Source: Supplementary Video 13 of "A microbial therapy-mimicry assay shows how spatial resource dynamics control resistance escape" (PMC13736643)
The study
The authors grow colonies from single engineered budding yeast cells (Saccharomyces cerevisiae, strain yNA16) on nutrient agar and use temperature as a stand-in for therapy. Unswitched cells are heat-sensitive: they divide at 30 °C (treatment off) but are designed to arrest at 35 °C (treatment on). At random, a cell can switch irreversibly to a heat-resistant state, which also changes its fluorescence colour.

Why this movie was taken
It is the continuous-treatment reference, to compare with no treatment and with on/off schedules. The colony first grows at 30 °C, then is kept at 35 °C to the end. Sensitive cells are shown in blue and resistant cells in yellow. One colony is seen in a single panel by multichannel fluorescence microscopy, one image every 30 min. The clock (hours:minutes) runs from 00:00, about 24 h after seeding, to 167:00. A grey outline around the frame marks treatment on. Scale bar 1 mm.

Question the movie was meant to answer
How do the size of the colony and the areas and positions of sensitive and resistant cells change over time when treatment is not paused?

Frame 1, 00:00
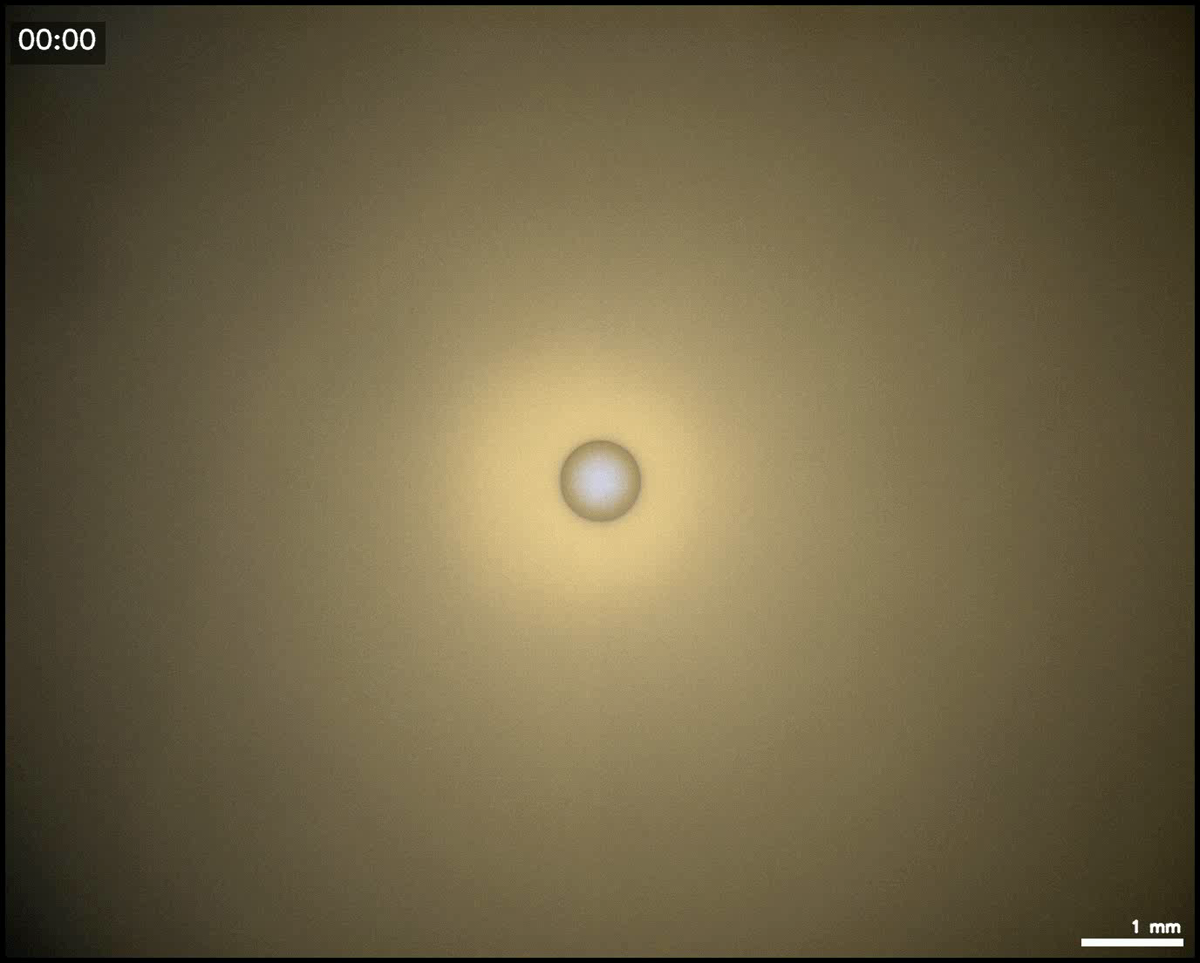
A budding yeast colony is a clone that cannot move: each daughter stays beside its mother, so growth pushes neighbours outward and upward, and descendants remain near where they were born. In other yeast colonies, expansion comes mostly from a rim of well-fed cells, while crowded interior cells slow as nutrients run down. Here most cells should be heat-sensitive, dividing at 30 °C and designed to arrest at 35 °C. Rare, irreversible switching creates heat-resistant cells that pass on both their resistance and their fluorescence. The experiment asks what happens once heat is applied and never lifted: whether sensitive cells really stop, and whether resistant clones, depending on where they arose, can grow out past them.

At present the colony is in its untreated phase, with no treatment outline around the frame. About a day of growth from one cell has built a smooth, round colony roughly 0.8 mm across, which implies even division around its edge. The sensitive-cell signal is strongest in the centre, probably because the dome is thickest there. No resistant sector is visible; the surrounding glow lies over cell-free agar, so it is background. Small resistant clones could still be present, hidden below detection.

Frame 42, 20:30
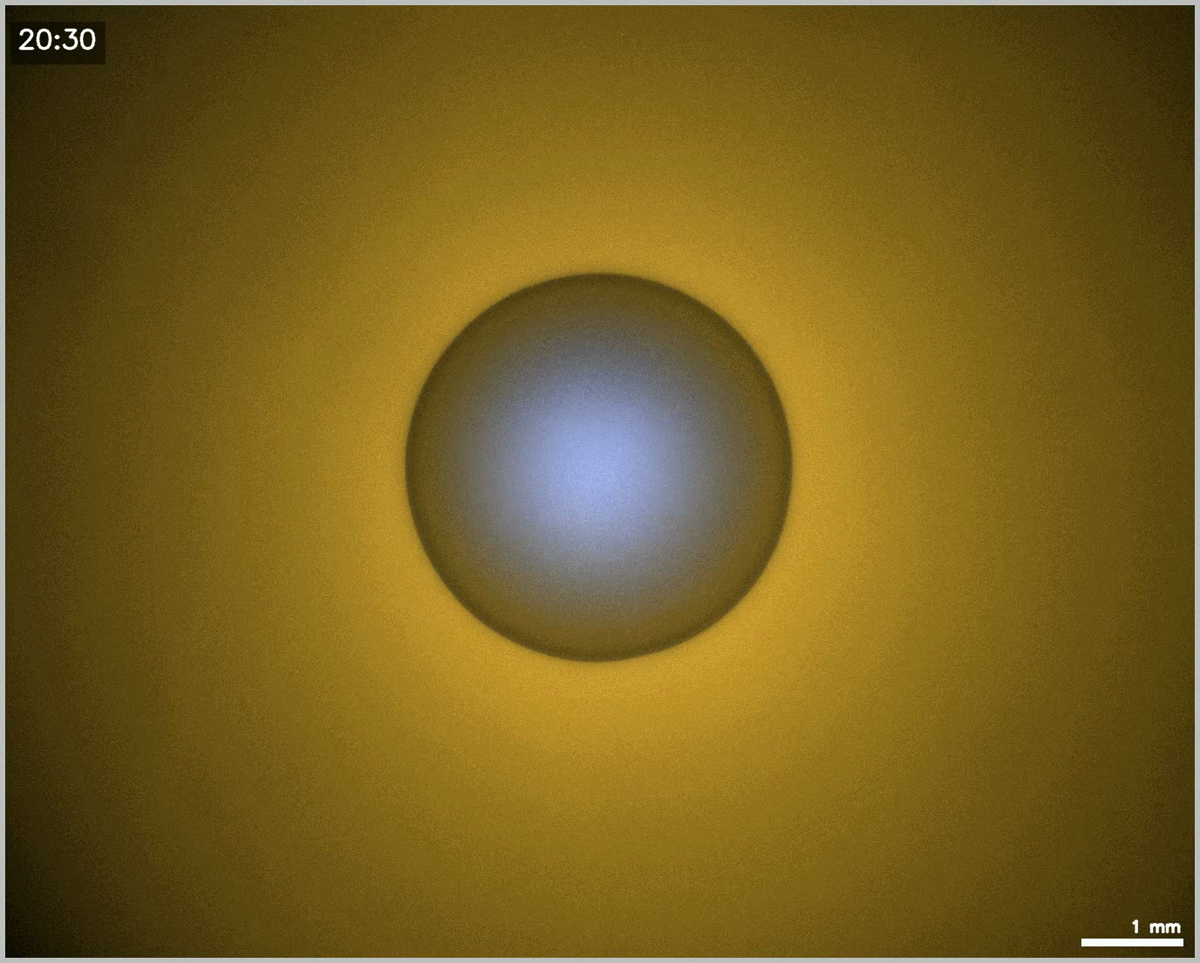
The heat-sensitive cells divided throughout the untreated phase and have kept expanding through the first 2.5 h of heat, taking the colony from about 0.8 to 3.4 mm when heat came on at 18:00 and to 3.8 mm now, a 21-fold gain in area overall. The diameter grew almost steadily, by about 0.14 to 0.16 mm per hour, rather than accelerating with size. If every cell had helped push the edge outward, expansion should have sped up as the colony grew. The steady advance therefore supports a growing rim of roughly constant width, with interior cells probably thickening the dome or slowing.

Heat has not slowed the edge yet. It runs slightly faster than just before, about 0.155 against 0.135 mm of diameter per hour, while the study's untreated colony eases to about 0.12 over the same hours. Warmth may speed growth and division before the block bites, or cells may already be enlarging; the movie cannot separate these.

The sensitive-cell signal still peaks centrally and fades toward the rim, probably because the edge is thinner or its newborn cells hold less mature fluorophore. The outline remains circular with no resistant sector, so any switched clones are still too small or dim to detect.

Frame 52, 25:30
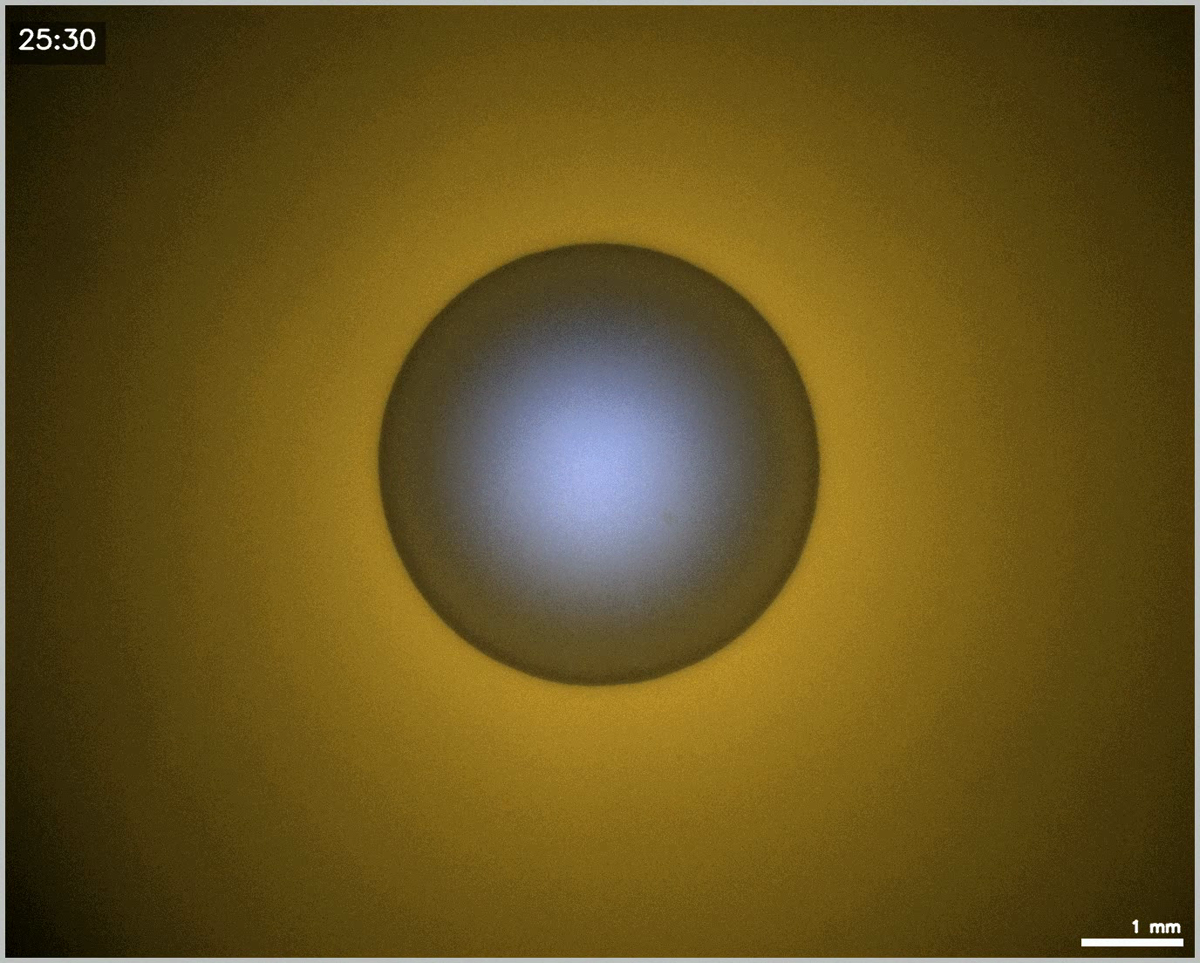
Heat is now restraining the sensitive cells, but they have not stopped. Between 2.5 and 7.5 h of treatment the colony still widened from about 3.8 to 4.3 mm, adding roughly 30% to its area. The edge first kept near its untreated pace (about 0.14 mm of diameter per hour), then eased step by step to about 0.08 by the end.

A gradual brake suggests that rim cells are failing one by one, probably as each uses up remaining functional protein or reaches the blocked step. In many temperature-sensitive cell-cycle mutants, arrested cells keep enlarging, which could also push the edge. Nutrient depletion is an unlikely cause: the study's untreated colony, at this same size and time, still widens by about 0.12 mm per hour.

The sensitive-cell signal becomes somewhat brighter and broader in the interior, so cells there are probably still making or maturing fluorophore, or thickening the dome. The edge stays round, with no resistant clone bulging out; any present has not yet gained a detectable lead.

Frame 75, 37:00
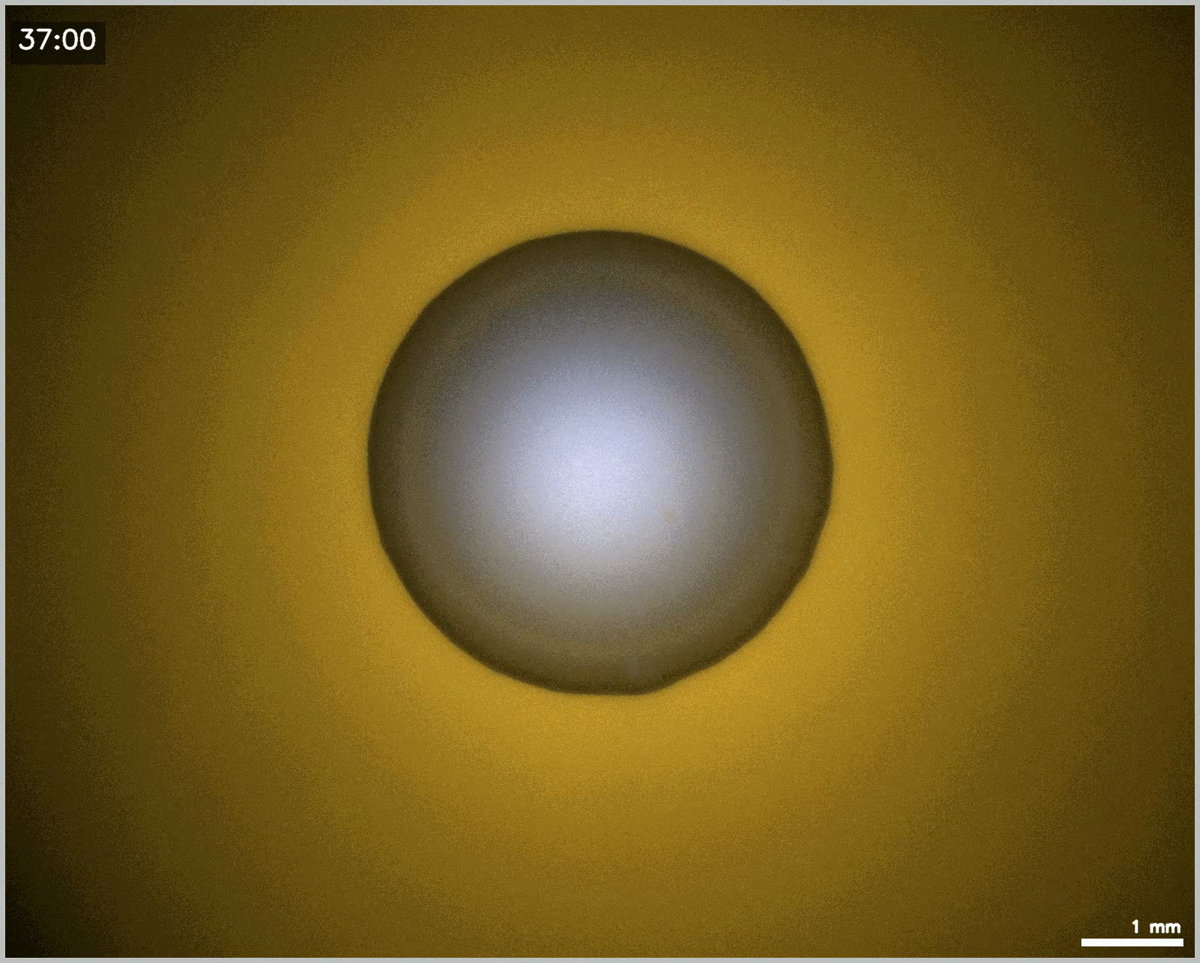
The sensitive population has now nearly stopped expanding, so heat holds the colony even though the brake took many hours to bite. Its diameter rose only from about 4.3 to 4.5 mm; most of that came before about 31:00, and the edge barely moved after 33:00. Over the same hours the study's untreated colony widens from about 4.4 to 5.7 mm, so arrest, not starvation, accounts for the stop.

The rim cells did not stop in unison: from about 28:30 the circle acquires flattened stretches and shallow shoulders, only about 0.01 mm deep on average. Neighbouring lineages probably arrested after different numbers of divisions. Small resistant clones could also hold up the shoulders, but these have not kept advancing or shown a distinct resistant-cell signal.

The interior brightens further and gains signal in the resistant-cell channel. This rise is smooth and centred on the dome rather than sharply bounded like a clone, and a similar proportional rise occurs in the untreated colony. Autofluorescence or channel overlap from a thickening, ageing colony is therefore likelier than mass switching or heat stress, although scattered resistant cells remain possible.

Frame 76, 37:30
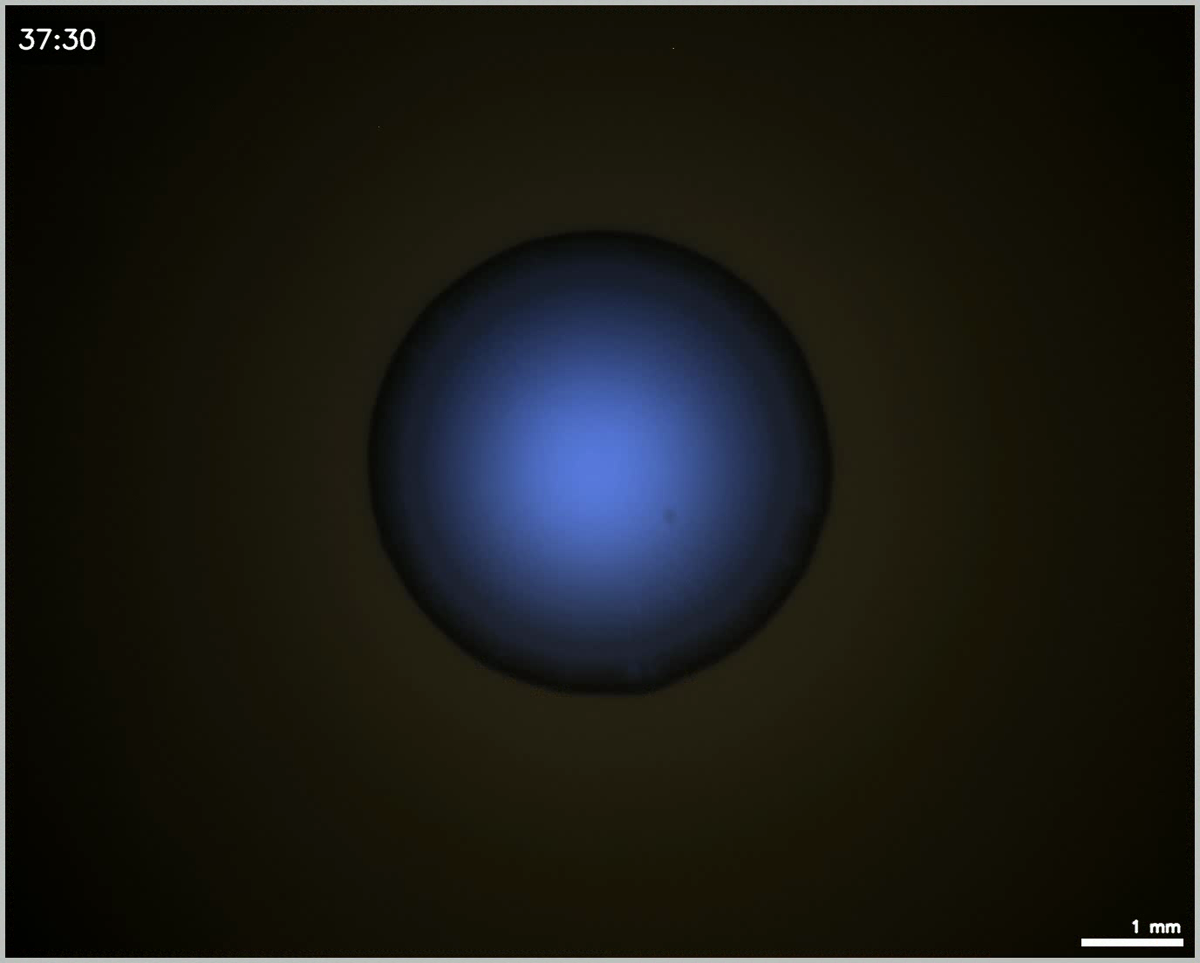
The heat-sensitive colony did not measurably change in this half hour. Its diameter stays at about 4.5 mm and the flattened stretches and shoulders of its rim keep their places, as expected if most edge cells are arrested.

The resistant-cell channel collapses between two consecutive images, to roughly a sixth over both the colony and the cell-free agar. Cells could not lose fluorophore that fast, and agar has none to lose, so this is a change in exposure or display scaling. Because colony and agar fall by the same factor, the centre stays about 1.4 times as bright as the agar in this channel; the dip says nothing for or against real signal in the interior.

With that channel dimmed, sensitive-cell signal dominates the dome and no resistant sector stands out. One spot about 0.1 mm wide, off-centre in the interior, has reduced sensitive-cell signal in both frames. It could be a small switched clone, but without a clear resistant-cell signal, a surface pit or particle is equally plausible.

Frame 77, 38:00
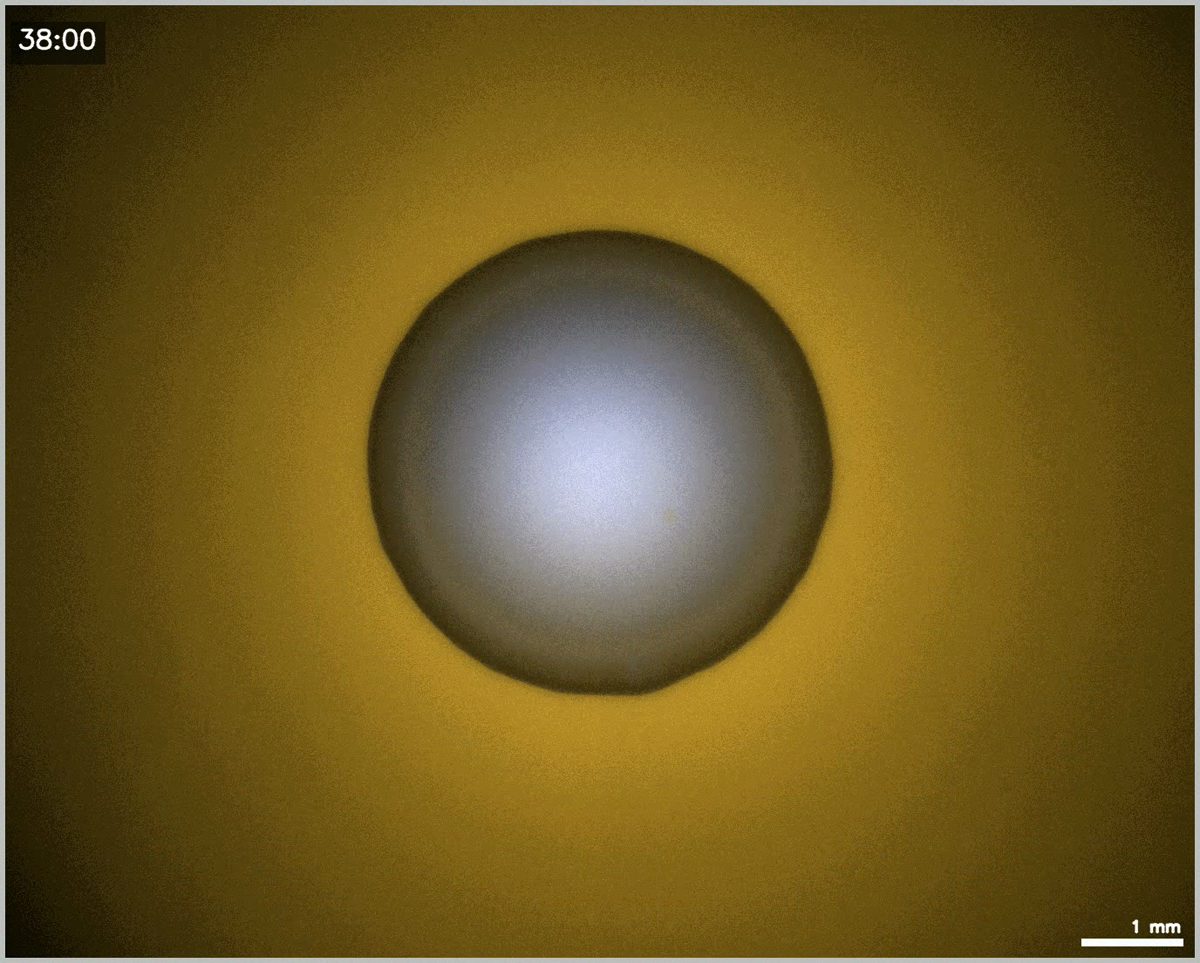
The heat-sensitive cells remain held: the colony is still about 4.5 mm across, and each flattened stretch and shoulder of its rim stays in place, so no edge lineage gained measurable ground in this half hour.

The resistant-cell channel jumps back up over the whole field, by the same factor over colony and cell-free agar, so this is again exposure or display scaling and not a wave of switching. The pale centre is sensitive-cell signal with the colony's own smooth signal in the resistant-cell channel added, back where it was an hour ago.

The small interior spot is more informative. It still lacks sensitive-cell signal, yet it now appears faintly tinted by the resistant-cell channel instead of dark. An opaque particle should dim both channels, so this tips the balance slightly toward a switched clone. The evidence is weak, because background showing through a patch of low sensitive-cell signal would look similar. If it is a clone, its cells are enclosed by arrested neighbours and have not visibly spread.

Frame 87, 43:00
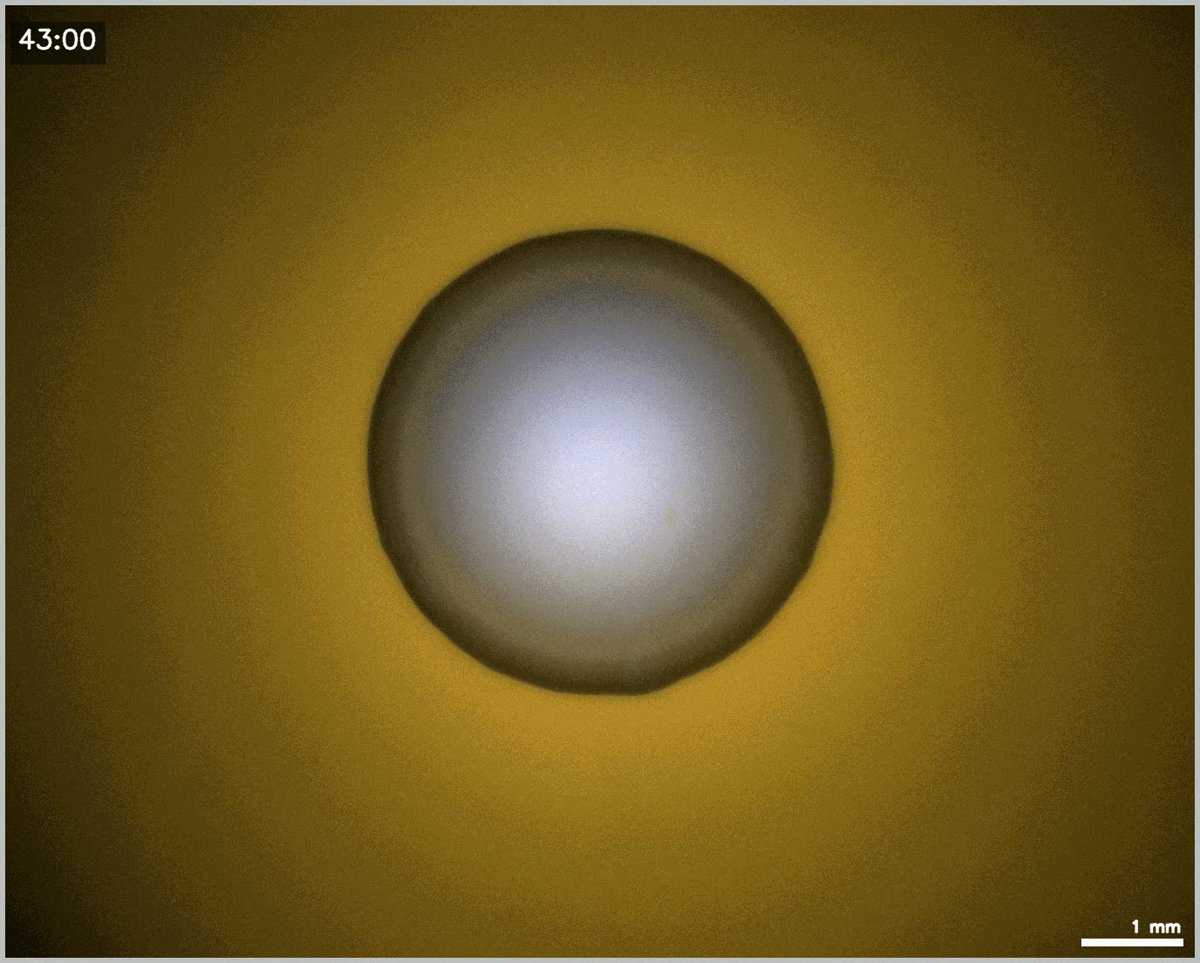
The sensitive cells stay held at the rim: after 20 to 25 h of heat the colony is still about 4.5 mm across, and its flats and shoulders keep their places. Over these same five hours the study's untreated colony widens by about 0.55 mm, so outward growth has effectively ceased, with no sign that the heat block is leaking.

Behind that fixed edge the colony is still changing. The bright central region gradually broadens, and the outermost rim becomes a more distinct dark band with a paler ring inside it. Cells may be enlarging or finishing residual divisions upward, steepening the dome's margin, or arrested cells may still be making fluorophore. The centre also grows paler as signal in the resistant-cell channel rises there relative to the agar. It is smooth and unbounded, and untreated colonies pale in the same way, so autofluorescence or channel overlap remains likelier than switching.

The small interior spot neither grows nor brightens. If it is a resistant clone, it is not visibly expanding, which weakens that reading slightly and keeps a surface pit or particle plausible.

